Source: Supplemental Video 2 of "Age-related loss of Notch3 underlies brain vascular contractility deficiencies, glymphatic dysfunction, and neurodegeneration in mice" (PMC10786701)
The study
The authors compare mice lacking Notch3 (Notch3–/–) with control littermates to test what this receptor, found in vascular smooth muscle cells and pericytes, does in brain vessels during ageing, including in fluid transport along the vessels.

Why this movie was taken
It is one of two intravital movies, imaged through thinned skull in anaesthetised mice (about 6 months old in the matching figure). Blue should be the vessel, labelled with a non-blocking anti-PECAM-1 antibody (endothelium); green should be 1 µm fluorescent beads infused into the cisterna magna. Spinning-disk microscope, 20x water objective. Single panel; printed clock 0 to 272 s over 13 frames, about 23 s apart if evenly spaced; scale bar 50 µm. The genotype is not printed or given in the caption; it is probably Notch3–/–, with Video 1 the control, but this is unsure.

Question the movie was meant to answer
What is the shape of the labelled vessel, and where are the beads relative to it, how many are there, and do they move?

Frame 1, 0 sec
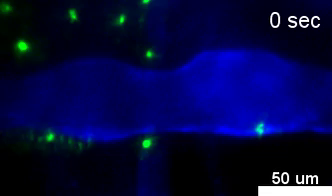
This is a large surface vessel of the mouse brain, probably a pial artery, and the fluid around it. PECAM-1 antibody marks its endothelium; the smooth muscle that would wrap an artery, where Notch3 acts, is unlabelled. From other work, cerebrospinal fluid moves along pial arteries in perivascular spaces, driven mainly by the heartbeat's motion of the wall (PMC6242982). Beads infused into the cisterna magna act as tracers: travelling beads report flow, while beads that stay put suggest trapping or stagnant fluid.

The endothelial tube is uneven at the outset, with two bulges roughly 55 µm wide joined by a waist of about 40 µm. Weak smooth-muscle support could allow such widening, but local tone or normal branching geometry could also contribute, and the genotype is unsure. A fainter, narrower vessel meets or passes beneath the waist.

Nine distinct beads are visible: six lie beyond one side of the vessel, one of them cut by the field edge, and three sit at or beside the opposite wall, one overlapping the endothelial edge. A string of weak spots also hugs that opposite wall, from the field edge along the left bulge, stopping short of the waist; it could be one bead moving during acquisition or several dim beads. Most beads thus appear to lie outside the lumen, though depth is unresolved, and one frame cannot establish flow.

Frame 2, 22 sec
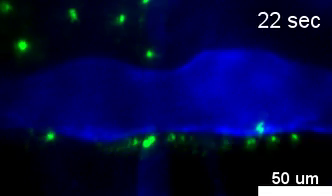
Fluid beside one wall of the vessel is probably carrying beads along it, toward the right bulge. The weak spots beside the left bulge have gone, and a new chain begins almost exactly where they stopped, runs about 130 µm past the waist and right bulge, and stays within about 10 µm of the PECAM-1-marked endothelium. That narrow track fits a perivascular space bordering the unlabelled mural layer. The simplest reading is that each image gathers several successive positions of a moving bead, and the second row continues the first. A leftward bead would have marked the right-bulge stretch first. Several beads remain possible, so identity is unproven.

The six beads beyond the opposite wall and two beads at the near wall have not moved, so they are probably stuck to tissue or sitting in very slow fluid. The bead at the waist looks elongated, perhaps because another bead is passing or has lodged against it. The bulges and waist keep their widths, so no slow diameter change is visible; pulsation faster than this sampling could still drive flow.

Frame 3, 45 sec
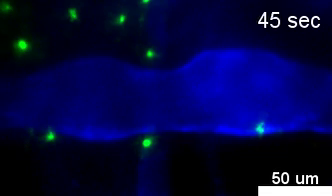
The fluid lane beside the near wall has cleared: every weak spot outside the PECAM-1-marked endothelium is gone, from the left bulge to beyond the right one. Beads that vanish within 23 s were not attached there, so this strengthens the case for intermittent transport past the wall. A bead moving toward the right bulge had only about 25 µm left to travel at the end of the 22 s chain, so leaving the field is the simplest explanation; a shift out of the focal plane is also possible. If one bead traced that whole 130 µm chain within its interval, it moved at least about 6 µm/s. In other mice, tracer beads along pial arteries average 18.7 µm/s, with a 95% confidence interval of 9.4–28 (PMC6242982).

The waist bead is round again, so its elongation probably came from a passing bead rather than a newly lodged one. It and the other two near-wall beads stay fixed, probably adhering to tissue without blocking the lane. The six beads beyond the opposite wall also stay put. The endothelial outline is unchanged, so no slow constriction or dilation accompanies the clearance.

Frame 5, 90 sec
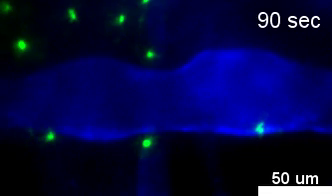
Fluid beyond the opposite wall also carries beads. At 68 s a loose row of weak or smeared spots lay outside the PECAM-1-marked endothelium, across the whole field from the left bulge, past the waist, to beyond the right bulge; by 90 s all had gone. The brightest smear, about 10 µm long and roughly parallel to the vessel, suggests a bead moving during exposure. The gaps, about 25–60 µm, are wider than in the near-wall rows, so if one bead left them it travelled faster, at least about 9 µm/s. Direction and bead number remain unknown on this side, because the row spans the field in a single image.

These spots sat mostly 10–20 µm from the endothelium. Perivascular spaces flank pial arteries on both sides in other mice and are about 40 µm wide (PMC6242982), so this fits, although depth is unresolved.

Moving fluid here makes stagnation an unlikely reason for the six fixed beads on this side; like the three near the other wall, they are more probably stuck to tissue while fluid passes. The near-wall lane stays clear, and the bulges and waist keep their widths, so no slow diameter change accompanies this passage.

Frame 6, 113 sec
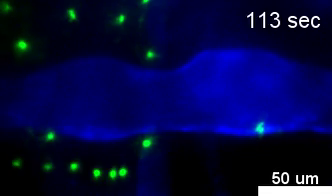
Fluid on the near-wall side is carrying beads again, now farther out. Six spots absent at 90 s form a row about 70 µm long beside the left bulge, roughly 20–25 µm from the PECAM-1-marked endothelium, ending just short of the narrower vessel at the waist. The earlier 10 µm track was therefore not the full width of the fluid path on this side; this row may lie in the outer perivascular space or the open subarachnoid space.

The gaps shrink steadily from about 20 to 7 µm toward the narrower vessel, while the spots brighten. If travel is again toward the right bulge, as the 0–22 s rows favour, one bead caught repeatedly would be slowing and coming into focus as it nears that vessel. Speeding up away from it, or six separate beads, would leave the same pattern, so this row alone does not settle direction.

The nine fixed beads have not moved, and the bulges and waist keep their widths, so this passage again needs no visible slow diameter change.

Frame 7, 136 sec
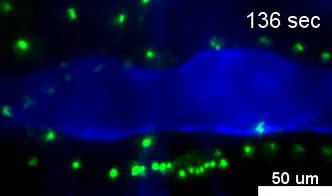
Fluid now carries beads on both sides of the vessel at once, this movie's busiest transport so far. On the near-wall side, spots run across the whole field, passing the narrower vessel that had marked the row's end at 113 s and converging to about 10 µm from the right bulge. This links the outer row to the earlier wall-hugging track, so both probably belong to one perivascular path.

Gaps between spots are about 25–30 µm beside the left bulge, mostly 3–15 µm from just before the narrower vessel to the start of the right bulge, then roughly 17–19 µm. The crowded stretch begins where the 113 s row ended, which favours one bead continuing toward the right bulge. The widely spaced spots behind it then need a second bead that has just entered and moves faster. A dimmer, defocused trail beside the crowded stretch suggests another at a different depth. Crowding may therefore reflect slowing, overlapping beads, or both.

A fainter trail crosses the left bulge's outline, then follows the right bulge's opposite wall. Those beads probably pass above or below the vessel, since blood would sweep them away much faster.

The nine fixed beads and the PECAM-1-marked outline are unchanged.

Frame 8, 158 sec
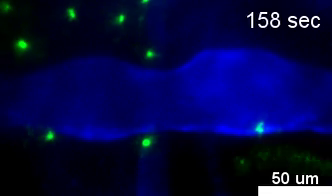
The fluid paths on both sides have cleared again, so the burst at 136 s was a passing group of beads, not a build-up. All the closely spaced beads around the narrower vessel are gone, which argues against lasting trapping there: if they slowed, they still moved on, or drifted out of focus.

Only a faint, grainy band persists, about 10–20 µm outside the PECAM-1-marked near wall beside the right bulge and reaching the field edge. It probably comes from one or more beads moving above or below focus. The dim, defocused trail seen at 136 s stopped at the start of the right bulge, and this band begins about 10–15 µm farther on with a similar blurred look, so it probably shows the same deeper or shallower bead continuing toward the right bulge. The match rests on position and blur, so identity is unproven.

The nine fixed beads stay put with no visible additions, so this busy passage left no new bead lodged in view. The bulges and waist keep their widths.

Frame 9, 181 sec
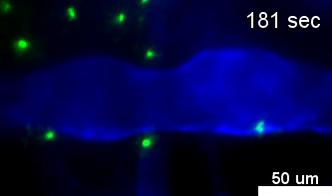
The fluid paths on both sides of the vessel now hold no visible travelling beads. The grainy band outside the PECAM-1-marked wall beside the right bulge, about 65 µm long at 158 s, has gone completely. Its loss within 23 s argues against tissue autofluorescence or beads stuck out of focus, and supports the idea that it came from one or more moving beads, perhaps the tail of the 136 s group. They probably left the field past the right bulge, where the band met its edge, or sank farther from focus.

Similar empty moments came at 45 and 90 s, so beads probably arrive in sparse, irregular groups. An empty path does not mean the fluid has stopped, because flow is seen only when a bead passes.

The nine fixed beads keep their places with none added, consistent with firm attachment, and the bulges and waist keep their widths.

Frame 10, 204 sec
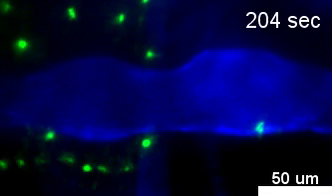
Fluid on the near-wall side carries beads again, ending the empty spell at 181 s. Seven spots form a new row about 85 µm long, from the field edge along the left bulge, roughly 15–25 µm outside the PECAM-1-marked endothelium and ending just short of the narrower vessel. This nearly repeats the 113 s row, so beads probably follow a preferred route, in the outer perivascular space or the adjoining subarachnoid space.

Unlike at 113 s, the gaps vary irregularly between about 10 and 18 µm and brightness follows no order, which weakens the earlier idea that beads steadily slow toward the narrower vessel. One bead caught repeatedly while its speed and depth varied, perhaps with vessel pulsation, could produce this; so could several beads. A sideways step of about 6 µm midway allows either a bend or two beads. As at 0 and 113 s, the row touches the field edge beside the left bulge and stops mid-field, as expected if beads enter on that side.

The opposite side shows no new beads. The nine fixed beads and the bulges and waist are unchanged, so this passage again needs no visible slow diameter change.

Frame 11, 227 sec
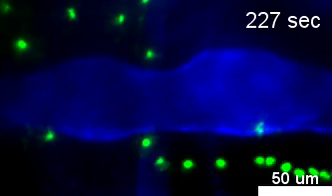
Fluid on the near-wall side now carries beads past the right bulge, while the seven-spot row beside the left bulge has gone. The new row has nine spots over about 110 µm, starting over the narrower vessel near where the 204 s row ended and running to the field edge. This repeats the handovers at 0–22 s and 113–136 s, always with the left-bulge stretch first, so travel toward the right bulge is strongly favoured. A new bead would have had to appear mid-field from another depth, since nothing lies beside the left bulge now.

The spots are all bright and round, so the beads probably stay near focus, though their clipped brightness hides smaller depth changes. If they are one bead caught repeatedly, it slowed beside the right bulge, where gaps shrink from 18–27 µm to 6–11 µm; separate beads could look similar. Wide gaps next to the narrower vessel weaken the 136 s idea that beads regularly slow there.

The row lies about 17–28 µm from the PECAM-1-marked endothelium and drifts outward, so the path does not always converge on the wall as at 136 s; it probably occupies a broad perivascular or adjoining subarachnoid space. The nine fixed beads and vessel outline are unchanged.

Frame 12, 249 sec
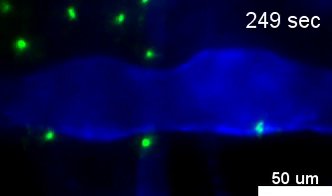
The fluid on the near-wall side has carried its beads away: all nine spots beside the right bulge, bright and in focus at 227 s, are gone. Unlike at 158 s, no haze remains, so the beads probably left the field rather than hovering just out of focus, although deeper sinking is possible. The tightly spaced spots have cleared too, so any slowing beside the right bulge was brief, not trapping.

The order from 204 to 249 s (row beside the left bulge, row beside the right bulge, then empty) fits one bead or group entering at one field edge and leaving at the other, travelling toward the right bulge. Together the two rows cover about 215 µm within two intervals, so a single bead averaged at least about 5 µm/s. It is a minimum because the bead may have entered late and left early; it therefore does not conflict with the roughly 19 µm/s reported in other mice (PMC6242982) and says nothing about Notch3 loss.

The nine fixed beads and the PECAM-1-marked bulges and waist are unchanged.

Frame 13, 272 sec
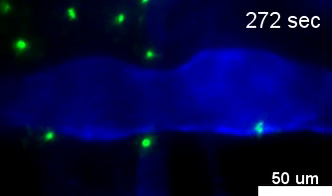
The fluid beside the vessel again carries no visible beads, and nothing measurable changes from 249 s. This is the first time two successive frames have been fully empty. It fits sparse, irregular bead arrival, but cannot show whether the fluid has slowed.

Over the whole movie, two bead populations stay distinct. Nine beads hold their places for all 272 s, so they are probably attached to tissue. Others appear and clear within one or two intervals, which supports open fluid paths beside the vessel. On the near-wall side, rows repeatedly pass from the left-bulge stretch to the right-bulge stretch and never the reverse, so travel toward the right bulge is strongly favoured there; beyond the opposite wall direction is unknown.

The PECAM-1-marked bulges and waist also persist, each width holding within about 1 µm, so they are more probably lasting wall shape than a passing constriction. Weak mural support from Notch3 loss could explain this, but genotype, smooth muscle and even arterial identity are not shown here. Steady widths do not exclude vasomotion, which runs at about 0.05–0.25 Hz in awake mice (PMC12361817): each image seems to gather much of its 23 s interval, so cycles that fast would be averaged away.

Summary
Cerebrospinal fluid appears to carry beads through spaces beside a large brain-surface vessel, probably a pial artery, whose endothelium is marked by PECAM-1. Elsewhere, arterial wall motion drives much of such flow, and infused beads gather around arteries rather than veins (PMC6242982). The smooth muscle and pericytes that use Notch3 are unlabelled here.

The vessel kept two bulges (about 55 µm wide) and a waist (about 40 µm) from 0 to 272 s. Nine beads stayed fixed, probably stuck to tissue. Other beads came and went in bursts. Spots lay along one wall beside the left bulge at 0 s, continued from there past the right bulge at 22 s, and cleared by 45 s. A row beyond the opposite wall at 68 s cleared by 90 s. Spots returned beside the left bulge at 113 s and appeared on both sides at 136 s. Only haze beside the right bulge remained at 158 s, and it was gone by 181 s. A row beside the left bulge at 204 s was replaced by one beside the right bulge at 227 s, then by nothing at 249 and 272 s. Each handover on the near-wall side ran toward the right bulge, so travel that way is strongly favoured there.

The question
The movie answers this largely. Shape is clear in every frame: an uneven tube with two bulges and a waist, and a fainter, narrower vessel meeting or passing beneath it. Nine fixed beads are visible throughout: six beyond one wall and three at or beside the other, one overlapping the endothelial edge. Transient spots lie mostly within about 30 µm outside the endothelium, some within 10 µm; one faint trail at 136 s crosses the vessel outline. Rows that appear, continue and clear (0–45 s, 113–158 s, 204–249 s) show that beads move. Only minimum speeds follow, about 5–9 µm/s if each row is one bead. The true number of moving beads, their depth, and direction beyond the opposite wall are unresolved, since one bead may leave several spots.

The companion movie shows a straighter vessel, about 31–35 µm wide, with many more beads moving beside it in every frame for 1200 s; here five of 13 frames have none. Neither movie prints a genotype, and bead supply may differ, so no Notch3 effect can be judged.

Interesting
1. Fixed beads persist while others pass, and no new bead visibly lodges in 272 s. Flow and retention may therefore coexist, with fixed beads held by leptomeningeal cells, macrophages or matrix. Confidence is high for persistence, low for cause. Test: label these structures and image in depth during and after infusion.

2. Similar rows at 113 and 204 s lie about 15–25 µm outside the wall beside the left bulge, and later rows continue them toward the right bulge, suggesting a preferred one-way route, perivascular or subarachnoid. Confidence is moderate to high for the route and direction, low for the compartment. Test: label the pial boundary and blood flow direction, and track single beads in fast volumes with heartbeat recording.

3. The bulges persist, with widths steady within about 1 µm. The wall could have focal mural weakness, but normal geometry could explain this, and vasomotion or pulsation faster than the 23 s interval would be hidden. Confidence is high for stable shape, low for cause. Test: label smooth muscle, measure diameter rapidly in awake mice of both genotypes, and apply vasoactive drugs.

